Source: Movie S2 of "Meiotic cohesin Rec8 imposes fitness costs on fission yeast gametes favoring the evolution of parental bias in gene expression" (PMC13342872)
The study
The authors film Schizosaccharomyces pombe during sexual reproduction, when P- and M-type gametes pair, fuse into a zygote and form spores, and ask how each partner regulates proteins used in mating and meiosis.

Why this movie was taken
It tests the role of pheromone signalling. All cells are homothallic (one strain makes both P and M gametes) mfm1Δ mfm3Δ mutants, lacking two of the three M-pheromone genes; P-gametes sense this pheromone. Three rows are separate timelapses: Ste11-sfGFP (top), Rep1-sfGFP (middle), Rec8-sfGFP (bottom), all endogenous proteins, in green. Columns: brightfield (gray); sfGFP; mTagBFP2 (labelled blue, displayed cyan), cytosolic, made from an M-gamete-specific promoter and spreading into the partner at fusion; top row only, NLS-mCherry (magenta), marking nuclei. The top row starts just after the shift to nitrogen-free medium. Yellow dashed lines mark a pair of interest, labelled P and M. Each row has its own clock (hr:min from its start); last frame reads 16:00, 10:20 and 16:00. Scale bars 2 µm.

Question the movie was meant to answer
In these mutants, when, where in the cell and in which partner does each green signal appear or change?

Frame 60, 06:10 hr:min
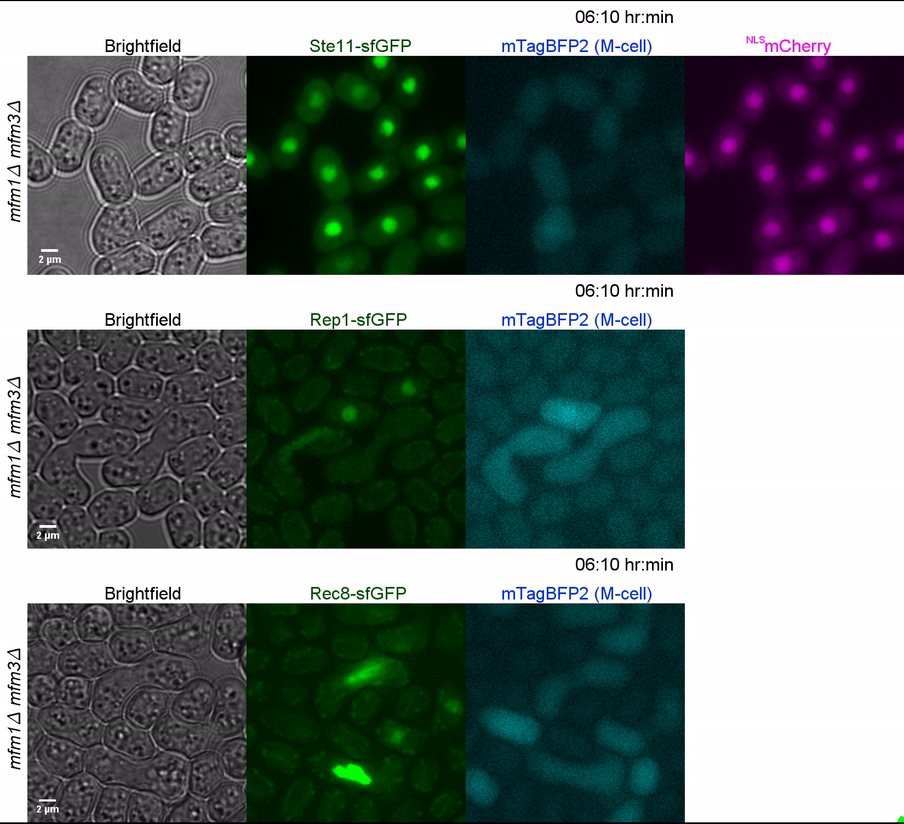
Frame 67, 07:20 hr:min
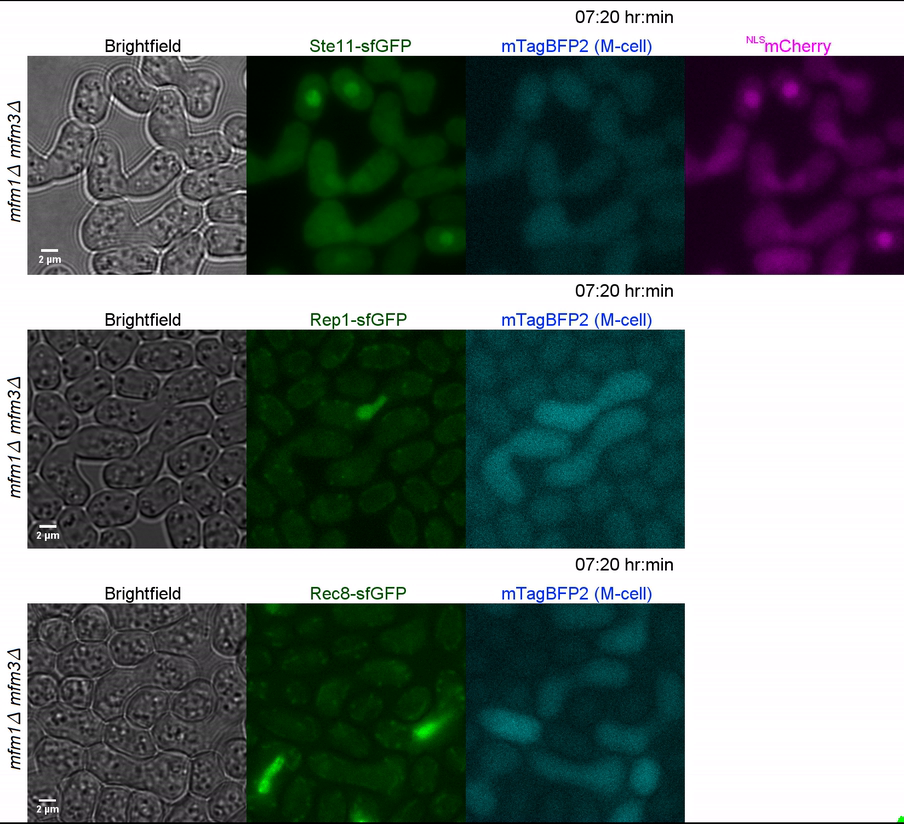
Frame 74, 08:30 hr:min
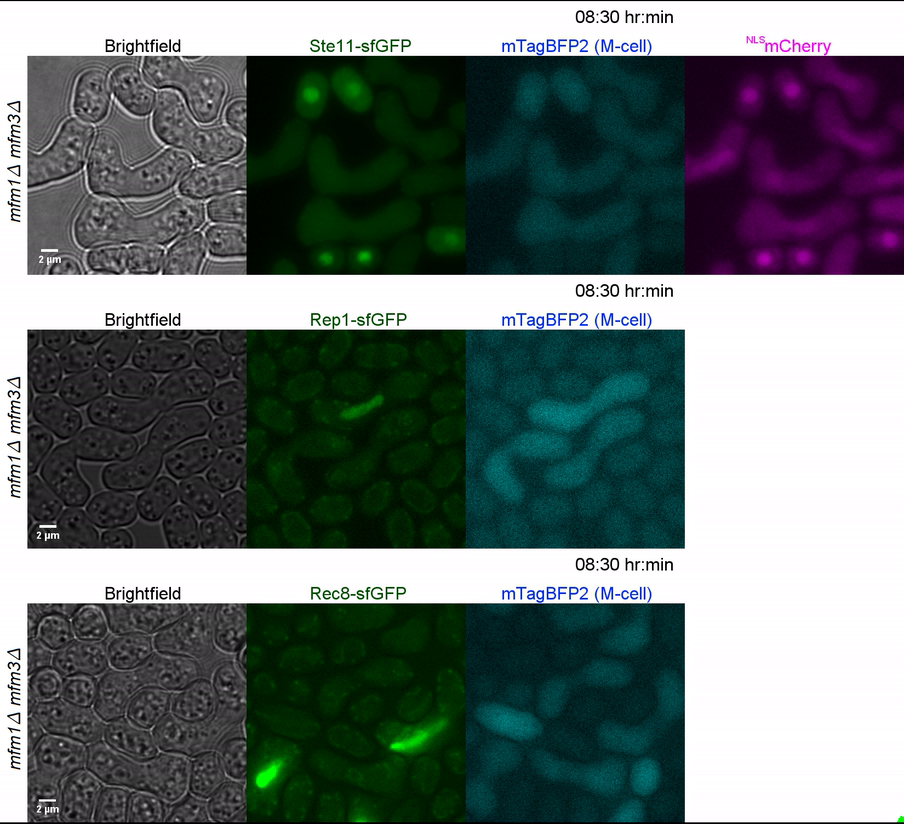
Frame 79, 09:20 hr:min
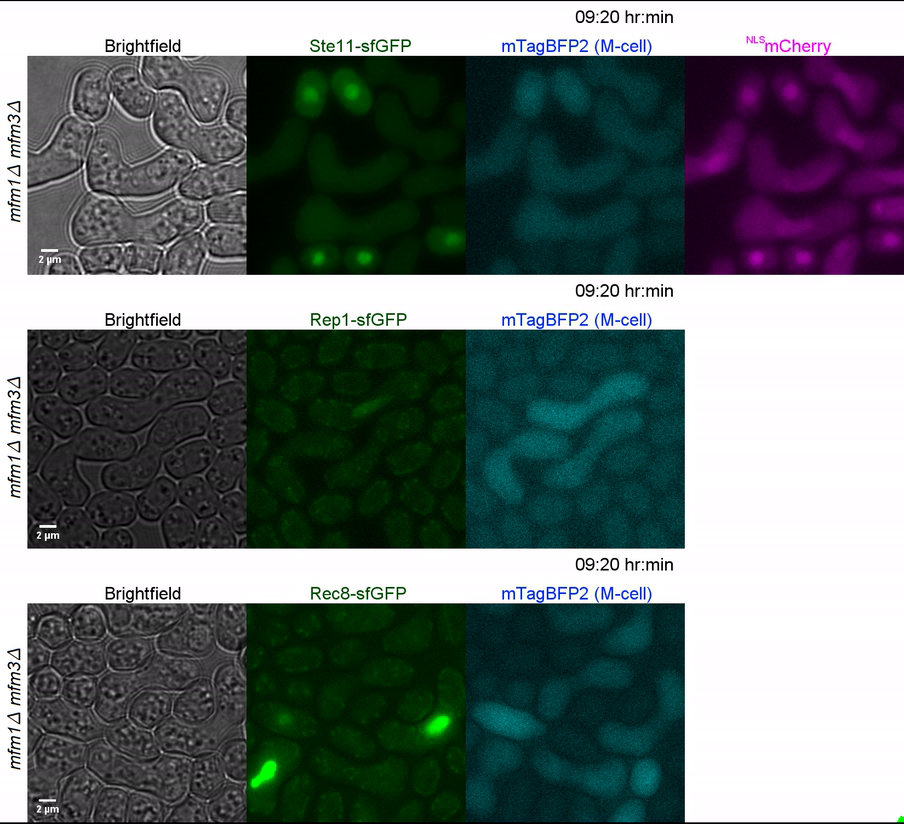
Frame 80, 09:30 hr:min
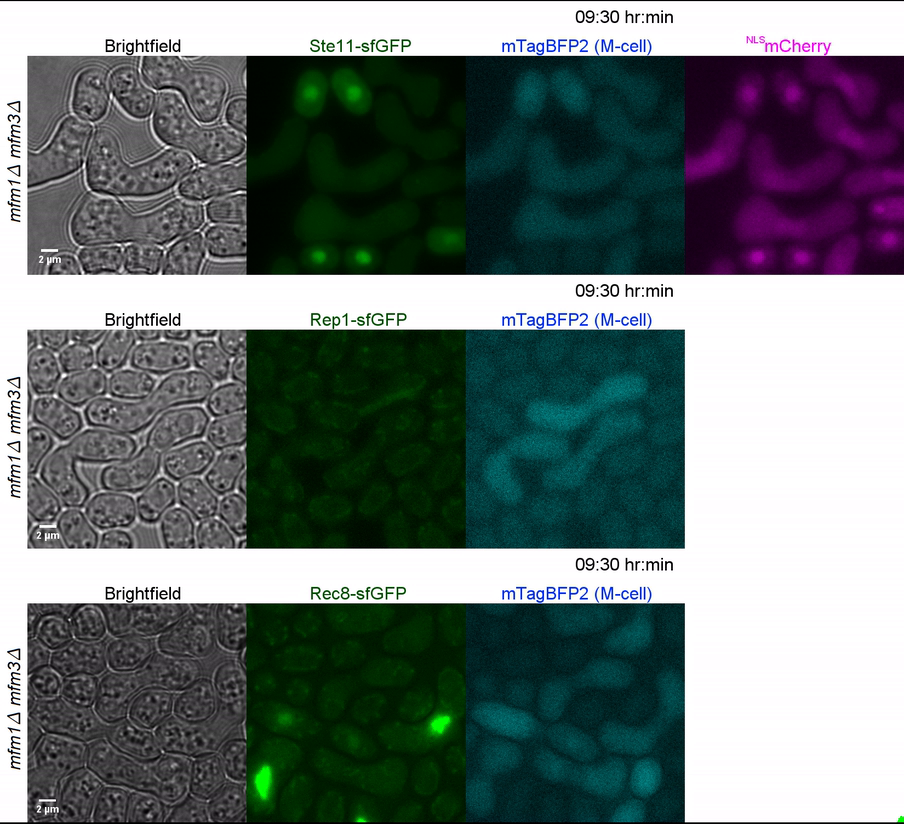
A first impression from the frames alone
Ste11 and NLS-mCherry leave the nucleus together soon after fusion, and NLS-mCherry stays largely diffuse for about four hours. Seen: mTagBFP2 enters the marked P-cell from about 06:40, both nuclear signals persist about 20 minutes, then both fill the zygote. Unfused neighbours on the same frames keep both proteins nuclear, so bleaching or focus drift is unlikely. Several NLS-mCherry nuclei are evident again only from about 11:10. Known: envelope permeability changes are described at anaphase II, much later than this release. Inference: the zygote may lower nuclear import or raise envelope leakage around karyogamy. Besides any accidental leak, this could quickly cut Ste11 off from mating genes before it is degraded. The study's wild-type movie also shows diffuse NLS-mCherry, so it is probably not caused by the mfm deletions.

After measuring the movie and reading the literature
Small nuclear reporter spills out after yeast fertilisation
Within about half an hour of two fission yeast gametes fusing, a small nuclear reporter spreads through the zygote and stays mostly there for hours, while the mating regulator Ste11 usually leaves about ten minutes earlier and larger nuclear proteins stay mainly inside.

Two things are untested: whether import slows or leakage rises, and whether size alone separates the reporters. The following is what is seen.

After gametes fuse, NLS-mCherry moves out of the nucleus. In the marked pair BFP crosses at 06:40 and nuclear excess falls from 0.20 to 0.02 within 40 minutes; in the central pair it falls from 0.22 to 0.04 in one frame. Cytosolic mCherry rises as this happens and unfused neighbours are stable. Total mCherry around the marked pair is flat during the fall. Nine of nine tracked nuclei, in about six zygotes, behave this way. Wild-type zygotes do too, six of six nuclei in three zygotes, so the mfm deletions are not the cause.

The first reading needs two corrections. The proteins do not usually leave together. Ste11 is first in eight of nine mutant nuclei under every setting tried, and in six of six wild-type nuclei, by about one ten-minute frame; the marked P nucleus is a tie. In wild type two separate mCherry nuclei remain after Ste11 has left. Ste11 total has dropped only about 10% by then and its cytosolic level has risen, so exit appears to precede most degradation. Also, the diffuse period has two states: weak enrichment in the moving nucleus until about 09:40-09:50, then full loss before four spore nuclei appear, which fits the known mixing at anaphase II. Later signal includes newly made protein.

The nucleus is not simply open. 3sfGFP with the same NLS is brightly nuclear at 30 minutes in the pair shown. mCherry-Pcn1 stays clearly nuclear in seven of seven zygotes. Against a clean size story, Pcn1 and ParB contrast also falls by roughly a third, so geometry or mild leakage is shared, and the reporters differ in binding and expression. A modest rise in leakage or fall in import remains the simplest inference; a small, low-contrast reporter would show it most. Ste11-sfGFP is large and leaves earlier, so it probably has its own route; CDK activity raised by Mei3 is a candidate, untested here.

The paper uses NLS-mCherry as a marker and attributes Ste11 loss to degradation. Its Ste11 plots, including Fig. S3 for this mutant, end around fusion with only a slight dip in ratio. The nearest opened paper describes mixing at anaphase II; the early partial shift and Ste11's lead were not found, but key older papers were unreadable here. Practical lesson: a small NLS reporter is a poor nuclear marker in zygotes. FRAP with one-, two- and three-copy reporters from one promoter would decide.

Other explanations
1. One shared envelope rupture (0.1). For: 1 of 9 mutant nuclei shows no lag; all lags are near the frame interval. Against: Ste11 first in 14 of 15; in wild type two separate mCherry nuclei remain after Ste11 leaves; larger cargo mostly retained; no recovery for hours.
2. General import shutdown (0.1). Against: 3sfGFP-NLS nuclear at +30 min; weak enrichment persists. A moderate slowdown is not excluded.
3. Optics and geometry of the stretched, moving nucleus (0.15 as main cause). For: Pcn1 contrast falls by about a quarter to a third early in horsetail and ParB similarly; NLS-mCherry starts from low contrast, so the fall looks more complete. Against: cytosolic mCherry rises about 20-25% in the mutant pairs and 13-15% in wild type (61 to 69-70) as nuclear excess drops; neighbours are stable.
4. New or cleaved mCherry (0.1). For: later total rise; cleavage untested. Against: flat total during release; re-entry into spore nuclei.
5. Ste11 nuclear loss by degradation alone (0.15). Against: cytosolic Ste11 rises (45 to 54) before its main fall, in 2 of 2 mutant pairs; new cytosolic Ste11 synthesis cannot be excluded.
6. mfm deletion effect: excluded as the cause by wild-type S1C.

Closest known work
Nearest, opened: PMC4735346, review of virtual nuclear envelope breakdown: nuclear and cytoplasmic molecules mix in anaphase II, transport is said to be maintained in meiosis I, and Nup132 loss leaves prophase permeability unaffected. Same: dispersal of nuclear proteins. What is left as new: a much earlier, partial loss of a small NLS cargo after fusion, and Ste11 exit ahead of it.
Other opened: PMC7712896, Rpn11-GFP stays nuclear through karyogamy and disperses at meiosis II; a small earlier cytoplasmic fraction was not excluded. PMC8061692, Pcn1 and other nuclear proteins through karyogamy and horsetail; the passages read describe no free NLS reporter. PMC7815208, Mei3 promotes CDK activity to block re-mating and CDK inhibits Ste11 at pre- and post-transcriptional levels; no Ste11 nuclear exit in the passages read.
Abstract only: PMC9754704 (nuclear basket detachment in budding yeast meiosis), PMC4291462 (budding yeast nuclear envelope fusion), PMC2901329 and PMC10547172 (Ste11 control).
Not opened: the original 2010 meiosis II papers and the 2018 re-fertilisation paper, which could contain earlier stages.

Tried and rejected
Simultaneous release: rejected in 8 of 9 mutant and 6 of 6 wild-type nuclei, not in the marked P nucleus. General opening: not supported by S2J, S5, S7. Thickness artefact: tested with ratios to diffuse Ste11 and BFP. Fixed-position core/ring values understate moving horsetail nuclei; region-based excess used instead, but its 1.35x-median threshold hides weak enrichment. S5 row 1 and some S7 regions have near-zero cytosol, so their ratios were not used; S7 columns 2 and 4 are too hazy. r0A and r0B in S5 were near or past fusion early, and late S5 frames include nuclear divisions. Regional totals include parts of neighbours. My first statement that Ste11 led in 9 of 9 was withdrawn after the robustness test.

